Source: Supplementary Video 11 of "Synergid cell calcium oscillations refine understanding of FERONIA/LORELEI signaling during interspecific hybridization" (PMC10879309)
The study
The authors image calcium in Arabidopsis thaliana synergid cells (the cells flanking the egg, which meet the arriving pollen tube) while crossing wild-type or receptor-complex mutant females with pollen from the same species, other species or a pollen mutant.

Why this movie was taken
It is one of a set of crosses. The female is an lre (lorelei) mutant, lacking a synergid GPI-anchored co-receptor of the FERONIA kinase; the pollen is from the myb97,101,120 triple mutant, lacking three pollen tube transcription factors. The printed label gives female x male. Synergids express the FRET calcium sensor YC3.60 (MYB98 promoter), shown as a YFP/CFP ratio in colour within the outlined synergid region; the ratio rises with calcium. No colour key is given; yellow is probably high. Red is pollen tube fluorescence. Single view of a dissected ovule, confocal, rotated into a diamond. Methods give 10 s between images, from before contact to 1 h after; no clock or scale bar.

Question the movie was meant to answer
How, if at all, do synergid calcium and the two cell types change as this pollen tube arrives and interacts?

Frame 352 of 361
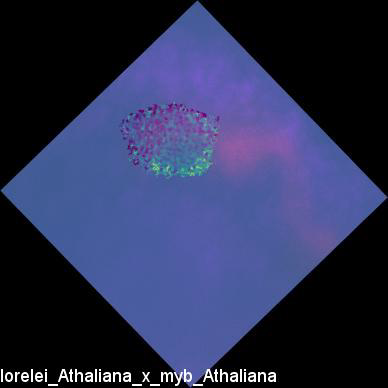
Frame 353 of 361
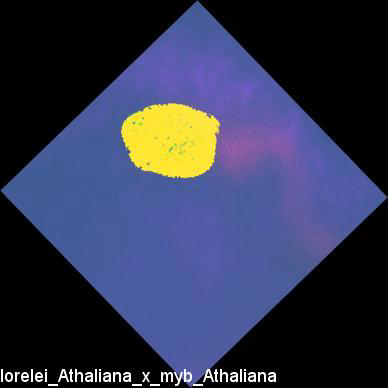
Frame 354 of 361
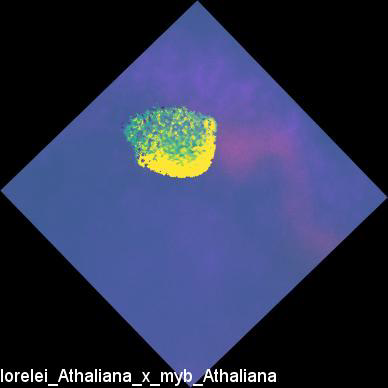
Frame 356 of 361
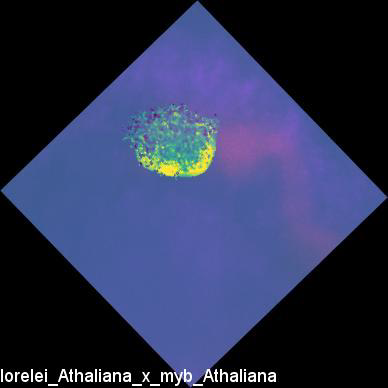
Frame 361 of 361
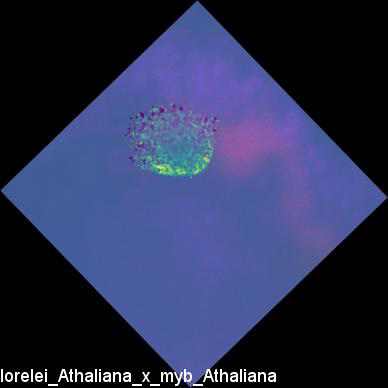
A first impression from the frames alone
Cell-wide calcium surge with graded recovery, and no visible tube burst or synergid collapse. Seen: at frame 352 the YC3.60 ratio is raised only in the farther half. At 353 almost the whole region is at the top of the scale. At 354 the farther half is still saturated while the rest has dropped, and the signal declines through 356 to 361. The tube and tissue look the same before and after 353. Established: in wild type a terminal calcium surge accompanies tube rupture and death of one synergid. Inference: a cell-wide load may be separable from tube rupture and may be at least briefly survivable. It could come from mass channel opening, a brief membrane breach or a calcium-triggered wave. A sensor-channel fault at 353 alone would not explain the spatially ordered decay over several images. The saturated first image could still be exaggerated, and rupture at another depth is possible.

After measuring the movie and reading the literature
Late calcium surge without visible pollen tube burst
In one mutant Arabidopsis ovule that had been nearly silent for almost an hour, the region of the two cells that receive the pollen tube suddenly filled with calcium and partly recovered over about 80 seconds, with no wild-type-like discharge or cell collapse visible in this one view; the paper's Figure 4A already plots this spike.

The tests that would decide the biology could not be run: there are no separate YFP and CFP images, no other focal planes, no viability or sperm-release score, and recording stops about 80 s after the event. Everything here rests on one event in one ovule.

Synergids are the two cells that receive the pollen tube. In wild type, reception ends with a large calcium rise as the tube bursts and one synergid dies. This lre ovule, visited by a myb triple-mutant tube, was almost quiet for nearly an hour. The sensor ratio then rose slightly at frame 352, jumped to 0.97 of the colour scale at 353, and fell to 0.40 by 361. The jump is about 75 times ordinary frame-to-frame scatter, and the red image did not change at that frame. A real calcium rise is likely.

Two details of the first reading fail. At 352 both halves rose. And the high side is not the side away from the tube: the nearest third stayed above the farthest third.

The lack of a burst was tested against Video 1, where the tube does burst, the synergid outline loses nearly half its area and red leaves the tube. Here the outline returns to its earlier size and tube red does not fall. But 'the tube looks the same' is too strong. Red beside the tip nearly doubles 30-40 s after the surge, though 26 of 252 earlier windows show as large a local rise, and the outline's left edge retracts about 5 pixels. Red-changed area lies within this movie's usual spread, but that test is weak because it does not single out the Video 1 burst. A hidden rupture is therefore a serious rival.

None of the four non-bursting movies opened has such a surge (0 of 4); the one bursting movie does. The surviving wild-type synergid also spikes and decays.

The favoured cause, strain or a small resealed breach from the lingering tube, is untested and below even odds. Survival is not shown, because the ratio has not returned to baseline.

The source paper already plots the event: the lorelei trace in Fig. 4A spikes at about 58.5 min in both cells without a burst mark. Its text reports occasional brief transients in this cross and no myb tube burst. Figs 1 to 5 were viewed; Supplementary Fig. 4, which holds the other traces, was unavailable. The finding is real but already in print; only its burst-like character is left undiscussed.

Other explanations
1. Tube burst or loss of one synergid out of plane or under the overlay (about 35%). For: wild-type burst gives similar saturation and decay in the surviving cell; red near the tip rises and the left outline retracts slightly soon after the surge; lre overgrowth is not complete (28% of ovules in lre-1/LRE heterozygotes, where about half of ovules carry the mutation; a check plus inference). Against: no wild-type-like area loss or fall in tube red; authors saw no myb burst.
2. Leftover receptor- or channel-driven transient (about 15%). For: small transients early and near 315-331. Against: this one is far larger and more abrupt.
3. Display, focus or ratio artefact (about 10%). For: clipped scale, bleached signal, red steps at 349-350, no raw channels. Against: ordered decay; 10 other red up-steps without a surge.

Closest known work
PMC10879309 (source, opened) is nearest: it plots this very spike in Fig. 4A and states that myb tubes were not seen to burst. Left as new: only the remark that this lre spike is burst-like in extent and decay, with a measured lack of wild-type-like discharge in 1 ovule. PMC4143946 (Denninger 2014): could not be opened; Ngo 2014: not opened; both known here only through the source, which cites a final rise at rupture. PMC3836714 (opened): myb triple mutant tubes overgrow and fail to discharge; no calcium data in the passages returned. PMC4412406 (opened): lre-1/LRE overgrowth in 28% of ovules. PMC12187931 (opened): ablation raises calcium in neighbouring undamaged root cells; different tissue and stimulus.

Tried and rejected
Repeated frame or one-frame sensor fault (no duplicates, red unchanged at 353, 8-frame decay). Red steps at 349-350 as trigger (10 other up-steps without such a surge). Signal highest away from the tube (opposite sign). Wild-type-like discharge (area and tube-red tests negative here; Video 1 positive). Red-changed-area as a burst detector: kept only as weak evidence because it does not single out the Video 1 burst. Decay constants not claimed: clipped peak, 8 frames.

